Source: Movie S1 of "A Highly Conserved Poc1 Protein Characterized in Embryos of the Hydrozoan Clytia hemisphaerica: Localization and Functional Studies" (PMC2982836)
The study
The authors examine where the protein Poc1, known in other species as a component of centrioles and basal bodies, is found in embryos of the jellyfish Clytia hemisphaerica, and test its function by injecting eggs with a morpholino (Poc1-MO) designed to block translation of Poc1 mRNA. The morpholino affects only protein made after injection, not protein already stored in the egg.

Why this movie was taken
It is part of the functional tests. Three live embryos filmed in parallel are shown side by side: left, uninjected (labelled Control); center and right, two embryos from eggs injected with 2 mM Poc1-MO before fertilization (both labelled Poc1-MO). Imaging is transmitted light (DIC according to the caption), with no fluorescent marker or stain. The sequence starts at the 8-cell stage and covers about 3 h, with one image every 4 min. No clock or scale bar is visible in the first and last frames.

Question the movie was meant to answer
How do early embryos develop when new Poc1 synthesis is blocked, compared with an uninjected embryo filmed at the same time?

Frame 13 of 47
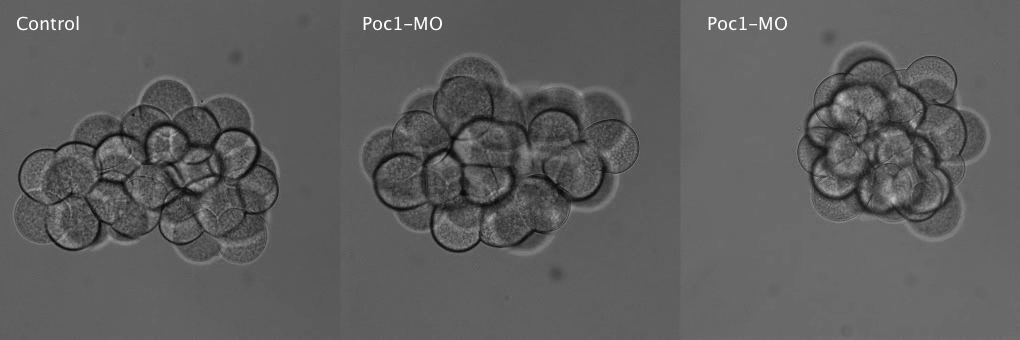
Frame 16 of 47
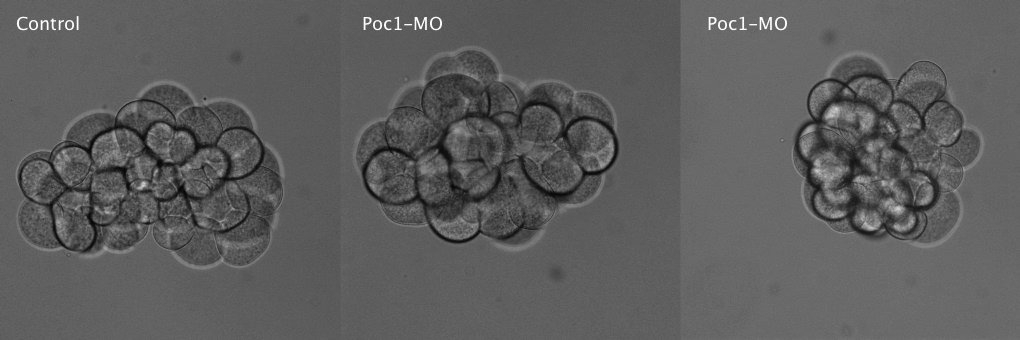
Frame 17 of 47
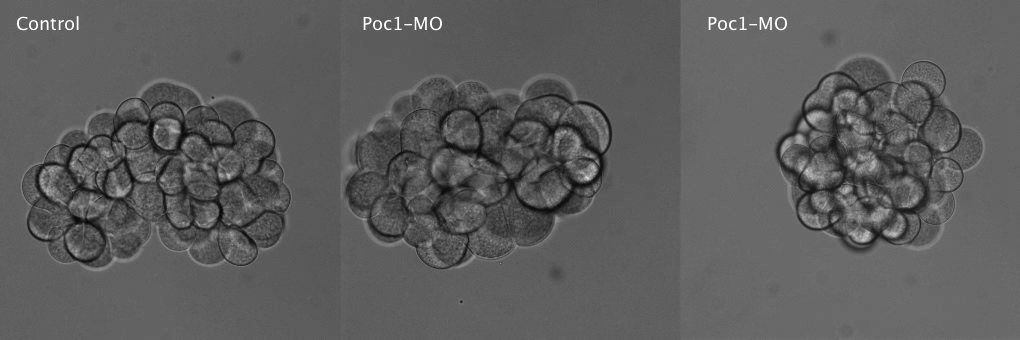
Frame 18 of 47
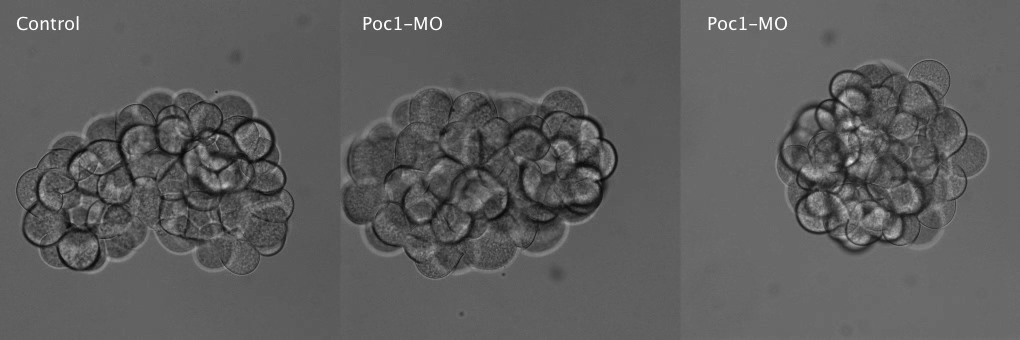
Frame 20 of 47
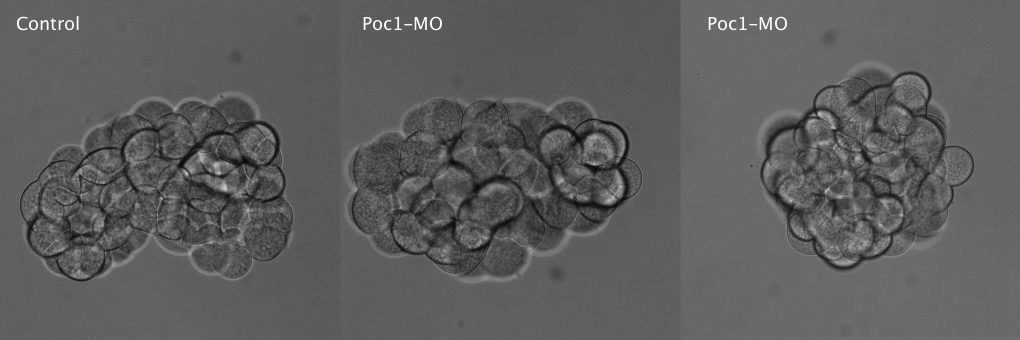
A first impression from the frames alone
Detached cells stop dividing at about the same size, whenever they reached it. Seen: one large marginal cell divides at frames 24-25 and a second only at about frames 29-31. The fifth, barely attached cell is already small and no visible division of it follows from about frame 20. All five end at a similar, roughly 64-cell-stage size. They stay there while the embryo completes further rounds, apart from late distortion on one flank. Inference: three lineages on different schedules reach a similar end size. That suggests either a limited number of divisions, as if a stored component such as Poc1 runs out, or a need for contact with the embryo to keep cycling. A purely random injection injury would not obviously give a common end size. Caveat: these cells are out of focus, so their sizes are approximate.

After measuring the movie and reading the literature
Shed jellyfish embryo cells stay undivided and large
In one jellyfish embryo with Poc1 production blocked, five cells shed from the surface stayed undivided while the embryo kept cleaving; two of the three parent lineages ended at the size of a 64-cell-stage cell, but the third did not clearly match and other undivided cells in the same study vary widely, so a built-in division limit is not shown.

What goes against the finding comes first. A common end size holds for two of three lineages, four of five cells, in one embryo, and the tests that could give it a cause (nuclear and centriole labels, control-morpholino embryos, isolated blastomeres) cannot be run on these movies.

What is seen is real. In the right-hand Poc1-morpholino embryo a top cell splits between frames 24 and 25, a left cell between 29 and 30, and a right cell sits at the margin undivided from frame 24. The embryo cleaves about every 24-28 min. The top pair then stays undivided for 88 min, the left pair for 56 min before it becomes irregular, and the right cell for 92 min. In sampled frames neither the control nor the other morpholino embryo shed a cell.

Cleavage halves volume, so I calibrated on the same embryo's 8-cell blastomeres, radius 39.7 px. Both late mothers match a 32-cell blastomere. The top daughters match 64-cell size and the left daughters 70-75-cell equivalents; volume is conserved across both splits, and one cell measured sharp and blurred gave the same radius. So one lineage was a round late, the other two rounds late, and they ended much alike.

The right cell does not clearly fit. It ends near a 93-cell equivalent, between the 64 and 128 steps. It shrinks from about 20-22 px at frames 17-22 to 18 px at frame 29, with a neck at frame 23, at an embryo round. It either divided, leaving a sister behind, or rounded up. A sixth, much smaller protruding cell was left out of the original count.

Two matching lineages do not show a limited number of divisions. Sisters match automatically, sizes come in twofold steps, and both mothers started at the same size. The source's Fig 5C shows a cell of about 85-95 um, by eye, undivided through gastrulation beside smaller ones, and rounded blastocoel cells in Movie S2 vary about fivefold in volume. A need for contact remains possible, but the two late mothers lagged while attached.

The ordinary reading is the authors': cycles lengthen unevenly as maternal Poc1 declines, and delayed or arrested cells leave the blastula, stated for this very embryo. That Poc1 loss caused the shedding here is inferred, not shown. A related exclusion of failing blastula cells is described in Xenopus (PMC2733083). What is left as new is a size comparison of five cells, too small to support a rule.

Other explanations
(a) A stored component gives a fixed number of divisions. For: 2 of 3 lineages, a round apart, end near 64-cell size. Against: the right cell's size and its drop at frames 22-29; the smaller sixth cell; neighbours from the same egg keep dividing; Fig 5C shows a cell undivided through gastrulation, by eye about 85-95 um against its scale bar, near an 8-cell blastomere (about 80 um if the Fig 5A bar applies to its first column), beside smaller undivided cells; the spread in S2. Decisive test, not possible here: lineage and centriole labels with rescue. Probability 0.06.
(b) Contact with the embryo is needed to keep cycling. For: 0 of 5 free or nearly free cells clearly divided again. Against: both late mothers had already missed rounds while attached, and divided when barely attached. Decisive test, not possible here: isolated uninjected blastomeres. Probability 0.12.
(c) Injection damage, abnormal DNA content or other sick lineages excluded. For: late distortion of the left pair; the other injected embryo shed none. Against: authors state mock-injected embryos were normal (data not shown) and mRNA rescued morphology (Table 1), though neither concerns shed cells. Decisive test, not possible here: control-morpholino embryos and nuclear label. Probability 0.14.
(d) Optical artefact. Against: spheres visibly split, volume is conserved (24.9 to 19.9 and 19.8 px; 24.2 to 18.9 and 19.3 px), and the focus check holds. Probability 0.03.

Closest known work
PMC2982836 (opened, read in full): same embryo; reports delay, detachment, arrest and maternal depletion. Left over as new: only the size comparison of five cells, which its own Fig 5C weighs against as a rule. PMC2733083 (opened at keyword passages): Xenopus cells failing a checkpoint at the midblastula transition undergo apoptosis, and if few are confined to the blastocoel while the embryo continues; same kind of exclusion, different trigger and species. PMC3131289 (opened at keyword passages): early asynchrony and unequal cell volumes in normal medaka; no detachment in those passages. PMC5058509 (opened, but the passages returned were only references): no use made of it beyond its abstract on cell-cycle delay under replication stress. PMC10917421 (not opened, abstract only): mouse embryos lacking centrioles activate a mitotic surveillance death pathway. Searches on isolated or dissociated blastomeres and division counts gave no direct match.

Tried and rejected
First circle fit clipped its gradient and saturated; replaced by edge points with RANSAC. Right-cell fits at frames 34 and 36 failed from wrong starting positions and were redone for every frame 30-47. The test for a right-cell division used three fitting arcs: the shrinkage survived, which went against the first reader's 'already small', but it is gradual enough (frames 22-29) that rounding up stays possible. First S2 fits missed their cells and were redone; two of the a check circles follow the outer dark rim, so they show spread only. Bright spots in blurred cells were not taken as nuclei, so nucleation is untested. I computed no chance probability for the size match; with halving steps and three lineages it has little weight.

